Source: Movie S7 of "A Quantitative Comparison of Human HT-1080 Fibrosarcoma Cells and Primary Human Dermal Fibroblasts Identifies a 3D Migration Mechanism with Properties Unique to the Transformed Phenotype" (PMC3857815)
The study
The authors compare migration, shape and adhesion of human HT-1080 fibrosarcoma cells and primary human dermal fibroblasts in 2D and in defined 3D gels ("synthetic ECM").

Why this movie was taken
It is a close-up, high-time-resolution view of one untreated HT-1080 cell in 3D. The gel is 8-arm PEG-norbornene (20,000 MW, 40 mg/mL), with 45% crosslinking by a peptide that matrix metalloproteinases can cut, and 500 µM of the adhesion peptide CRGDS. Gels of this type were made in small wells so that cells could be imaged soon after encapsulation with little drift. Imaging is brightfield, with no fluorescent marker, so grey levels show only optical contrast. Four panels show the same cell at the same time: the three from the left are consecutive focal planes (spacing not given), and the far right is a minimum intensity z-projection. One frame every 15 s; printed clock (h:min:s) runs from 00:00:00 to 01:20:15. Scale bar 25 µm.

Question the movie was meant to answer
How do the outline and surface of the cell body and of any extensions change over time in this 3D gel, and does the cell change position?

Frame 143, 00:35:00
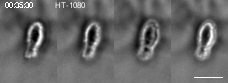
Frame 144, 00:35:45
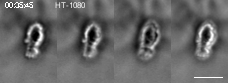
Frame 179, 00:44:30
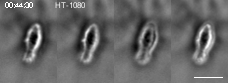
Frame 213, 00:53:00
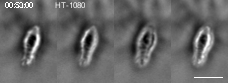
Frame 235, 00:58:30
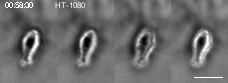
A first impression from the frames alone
Three discrete whole-cell clenches, 11 to 14 minutes apart, each followed by front extension. Seen: at 35:45 the cell shortens from both ends within one 15 s frame, the rim beads all round, and a smooth spindle is back by 38:45. My earlier close reading found similar two-ended shortening at about 49:15 (weaker surface wrinkling) and 01:00:45 (strong wrinkling, still partly visible in frame 248). After each one the tip passed its earlier limit. Inference: pulsed actomyosin tension may act as a slow relaxation cycle that resets the cell, drives a rear step and then lets the front extend. Release of rear adhesions alone would not pull the tip back. Two intervals cannot establish a rhythm, and extension after a clench could be coincidence.

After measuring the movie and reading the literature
Tumour cell briefly clenches from both ends
In one fibrosarcoma cell in a 3D gel, three sudden shortenings in 80 minutes drew both ends inward and crumpled the surface, then mostly relaxed; the cause is untested, and nothing shows that they reset the cell or drive it forward.

Tests this claim needs but could not have: a contractility sensor, an inhibitor during such events, and more cells at this frame rate. One test that could be run, whether clenches are followed by extra front advance, did not support it.

What is seen is narrow but clear. One HT-1080 cell crawling through a degradable gel shortens abruptly three times in 80 minutes, at about 35:45, 49:15 and 01:00:45. The tip is pulled back by 1.3, 1.3 and 2.4 um in panel 2, and the rear moves forward by 1.6, 1.8 and 2.1 um in panel 1. The flanks crumple at the same time, giving the three largest detrended roughness peaks. The tip recovers within about a minute in 3 of 3 events; the panel-1 rear recoils in 2 of 3. Opposite motion of the two ends, and brightness jumps that fall at other frames (131 and 218), make a stage or exposure artefact unlikely.

Several measurements weaken this. The rear jump is smaller or unclear in the other two focal planes. Undetrended roughness at frame 73 matches event 1. The tip alone oscillates as much earlier. The third event builds up over minutes, and a weak fourth candidate appears at frames 37-41.

The proposed meaning does not hold. Only 1 of 3 clenches leaves a clear rear step. The tip passes its old limit after 3 of 3, but also after 76-98% of arbitrary frames; the gain gives p = 0.06-0.30 across five windows. Two intervals cannot show a rhythm.

In another HT-1080 cell filmed for nearly three hours, three rear snaps occur without tip retraction, as rear release should look. A further cell shows one slow rounding. The clench therefore repeats in 0 of 2 other cells.

The best reading is a brief contraction of the cortex in this cell, at about 65%. Actomyosin is inferred only; ROCK inhibition reduces migration elsewhere in the paper but was not applied to these events.

The authors saw part of this. They titled the movie 'cortex compression', and Figure S5B ends on the first clench. In the passages and figures read, I found no mention of the repeats or recoil. Rho waves across migrating cells and excitable Rho retraction pulses are known. What remains is a small, measured, single-cell example of a known kind of behaviour.

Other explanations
1. Rear release with elastic recoil, about 12%. FOR: event 2 leaves a rear step; panel 2 shows no recoil in event 1; S5 has clear rear snaps (frames 131-135, 455-457, 487-489). AGAINST: in S5 the tip does not pull back (0 of 3), here it does (3 of 3).
2. Blebbing and tip-bleb retraction without cell-wide contraction, about 15%. FOR: early tip oscillation of similar size, roughness at frame 73, and the uneven rear signal between planes; the paper emphasises blebs. AGAINST: early oscillations lack a joint rear movement of 1.6-2.1 um in panel 1.
3. Focus, stage or exposure change, or cell tilt in z, about 8%. FOR: rear shift differs between planes; far-field change at 143 and 198. AGAINST: ends move oppositely, the tip moves in all three planes, brightness jumps fall elsewhere.
4. A regular oscillator: cannot be judged from two intervals.
5. Stress or light damage: not testable; the cell keeps advancing.

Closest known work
PMC3857815 (source, opened): nearest. Same cell; the first clench is drawn in Figure S5B and called cortex compression. Left as new: events 2 and 3, measured edges, partial recoil, and the negative front test.
PMC7380942 (opened in passages): Rho GTPase waves run from front to rear of migrating cells, with RhoA spikes and rear retraction; sensor-based, not a two-ended shortening in a 3D gel.
PMC11378911 (opened in passages): excitable Rho pulses with delayed myosin in minute-scale retractions of unpolarised endothelial cells; cell edge.
PMC7710677, PMC4328143, PMC6863396 (abstracts only): local Rho contraction pulses; contractility fluctuations triggering stable-bleb motility; RhoA-driven rear retraction in 3D matrix.

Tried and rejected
The first tracker lost the rear in early frames. Panel-1 rear at threshold 160 has false jumps at frames 207-225, so the rear-step table in a check was dropped for thresholds 135-155; the same threshold fault affects the a check rear residual there. Gel displacement by optical flow overlaps the cell and halo, with control frames as large as events; it includes an apparent 0.9 px shift above the cell at frame 144 in panel 1 that I cannot separate from the rear itself. No claim about gel traction. Width gain of 1-3 px is weak evidence of bulging. The tip test rests on 3 events with overlapping null windows. S5's automatic length mask was coarse, so its rear steps were checked by eye. Seven searches returned no direct match, weak evidence of absence.

